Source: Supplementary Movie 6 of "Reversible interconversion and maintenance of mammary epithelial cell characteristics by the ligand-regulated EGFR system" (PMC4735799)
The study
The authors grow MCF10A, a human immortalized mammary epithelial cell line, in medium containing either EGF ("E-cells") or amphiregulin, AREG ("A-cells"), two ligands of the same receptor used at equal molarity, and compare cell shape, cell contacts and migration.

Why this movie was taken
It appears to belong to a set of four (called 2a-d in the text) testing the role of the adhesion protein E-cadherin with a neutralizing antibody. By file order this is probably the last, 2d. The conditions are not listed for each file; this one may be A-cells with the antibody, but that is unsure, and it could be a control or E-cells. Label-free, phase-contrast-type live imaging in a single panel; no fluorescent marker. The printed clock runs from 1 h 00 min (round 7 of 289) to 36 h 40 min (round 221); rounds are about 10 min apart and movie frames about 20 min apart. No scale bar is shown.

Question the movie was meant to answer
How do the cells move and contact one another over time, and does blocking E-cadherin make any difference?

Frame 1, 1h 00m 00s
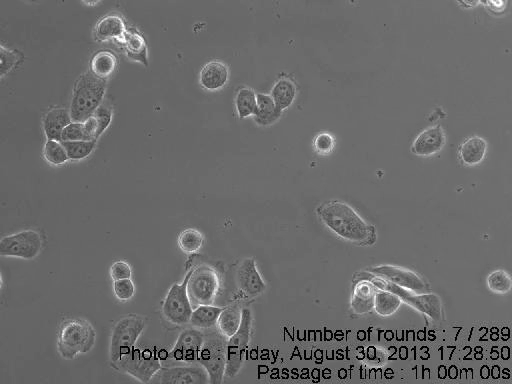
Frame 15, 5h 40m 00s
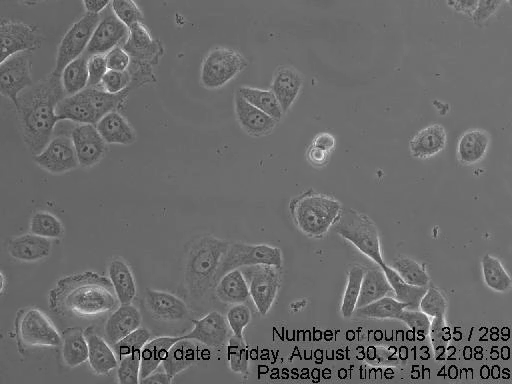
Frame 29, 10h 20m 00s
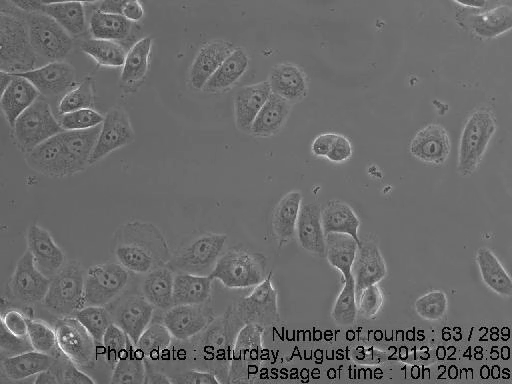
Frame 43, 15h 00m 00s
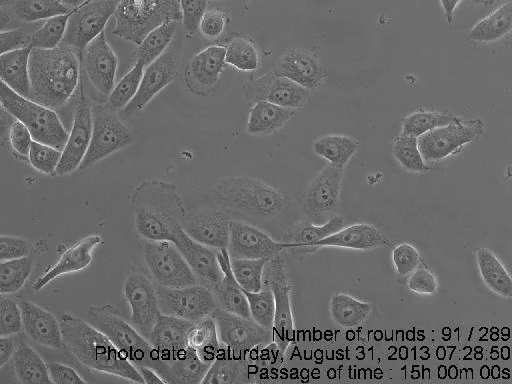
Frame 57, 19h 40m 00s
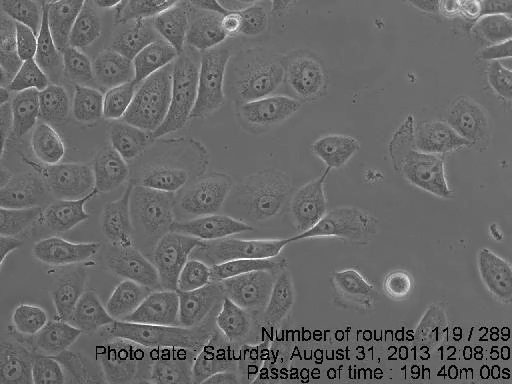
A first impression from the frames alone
A cell stays round for at least 4 h before becoming two, and its products stay compact for about 6 h more and remain linked for many hours. Seen: the cell is a sphere from 1 h to 5 h and two-lobed by 5h40m. The pair stays small and compact until about 11 h and spreads at about 12 h. The two products then seem to stay joined by a narrow neck until about 20 h, and one becomes a nearly stationary triangular cell. Most other cells in this dish round, split and flatten within 20 to 40 min. Known: in p53-competent epithelial cells, abnormally long mitosis can stop the daughters cycling. Inference: this may be a prolonged mitosis with slow recovery and perhaps delayed abscission. A late-attaching cell, or two cells already stuck together, is also possible. Several hours of round arrest followed by survival, delayed spreading and little movement would be a natural long-mitosis lineage.

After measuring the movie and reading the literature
A late-settling round cell divides, spreads slowly, recycles
One cell that had probably not yet flattened after plating stayed round for at least four hours, became two within about 20-40 minutes, and its daughters flattened late; one daughter very probably divided again, so a long stalled division is possible but not needed to explain it.

The decisive test, a chromatin label in the round phase, cannot be run here, so what follows about mitosis length is inference from one cell.

What is seen is real. A bright sphere persists from 1h00 to 5h00, is two cells at 5h20, and the pair stays compact until about 12h. Of 57 automatically detected sphere tracks, 54 last one frame and this one lasts 13. The two cells stay in contact until a strand is lost between 19h40 and 20h00.

The reading as a prolonged mitosis is not supported, though not excluded. The supplement states that cells were plated 6 h before imaging, so a round cell early on may simply not have spread. In the paper's other movies I followed four cells that stayed rounded for 3 h or more: two in s4, one in s6, one in s2. All four flattened without dividing. The target was smaller than 24 of 25 brief spheres in its dish and was enlarging before it lifted and split between frames 12 and 14. I infer that it entered an ordinary mitosis before it had spread.

Three results go against this reading. None of the four comparison cells divided while round, so the exact sequence is unique here. Two of the four show dark nuclear spots while round and the target shows none. And ring brightness rose before it fell, so there is no steady flattening. I therefore keep about 18% for a long mitosis. A stacked pair toppling gets about 10%: the lobes hold 1.2-1.4 times the sphere's volume, nearer a division than a stack, but the fit worked on one of three references.

The daughters' late spreading is a true delay against one spread neighbour's daughters; inherited weak adhesion is likely but untested. Their link is broad for hours before thinning, so delayed abscission is not shown. Suspended fibroblasts that complete abscission by pulling after re-adhesion are the nearest known case (PMC5823655).

The predicted arrest also fails, very probably. The triangular daughter moves off, rounds at 34h00 and is two at 34h20, about 29 h after birth. The weakest link, frame 94 to 95, holds on nucleolar pattern, although granules at frame 97 resemble those of a neighbour. The other daughter was lost after about 25h. Acentrosomal RPE1 cells arrest after mitoses of about 100 min (PMC4946878).

The source paper shows speeds and contacts only. This is a correct observation with a probably ordinary explanation.

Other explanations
Prolonged mitosis of 4 h or more (about 18%). For: sphere throughout, no nuclear spots visible, ends in division, and 54 of 57 spheres are so brief. Against: smaller than 24 of 25 brief spheres, enlargement before the lift, 4 of 4 long-rounded cells elsewhere were not dividing, and a daughter that very probably divides about 29 h later. Delay to about 100 min is followed by arrest in acentrosomal RPE1 (PMC4946878), but cycling again does not by itself rule out a long mitosis; working p53 in MCF10A is general knowledge. || Two cells stacked that toppled at frames 13-15 (about 10%). For: one lobe high and out of focus in frame 15. Against: lobe-to-sphere volume ratio 1.19 (frame 16) and 1.43 (frame 17), nearer 1.0 (division) than 2.0 (stack); the one usable reference division gave 1.03, and the fit failed on 2 of 3 references, so the test is weak. || Delayed abscission as an added feature (about 10%, compatible with the others). For: linked to 20h and ending in a strand. Against: broad contact first; no midbody can be scored. || Drift, focus or repeated frames (under 2%): neighbours and debris keep their places and the cell changes each frame.

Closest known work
Nearest opened: PMC5823655 (passages): BJ fibroblasts held in suspension delay abscission and complete it by pulling apart after re-adhesion (about 60% within 9 h, against 2-3 h when adherent). Same: a poorly adherent dividing pair that parts only after spreading. Different: fibroblasts held 3 h in suspension, midbody markers. Left as new: only one unlabelled MCF10A example. PMC4946878 (opened, passages): mitosis lengthened from ~30 to ~100 min by centrosome loss gives p53-dependent arrest in RPE1; our daughter very probably divides again. Abstract only: PMC10104879 (mitotic cells bind matrix but cannot spread) and PMC10165398 (interphase rounding on partial adhesion loss resembles mitotic rounding); PMC5058720 (adhesion needed for abscission). No paper found on this exact sequence in MCF10A.

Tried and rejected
Second outer diffraction ring as a sign of mitotic lift: absent in target frames 1-12 and present in frame 13, but found in only 9 of 25 reference spheres and also in the non-dividing s6 sphere, so dropped. Ring-fit volume test: 1 of 3 references usable. Template tracking of the triangular cell lost it by frame 70. Lower product could not be followed past about frame 74. Search of s5 by detector and one crop found no long-round single cell of this kind. Population cell-cycle length was not measured, so whether 29 h is a normal interval is unknown.

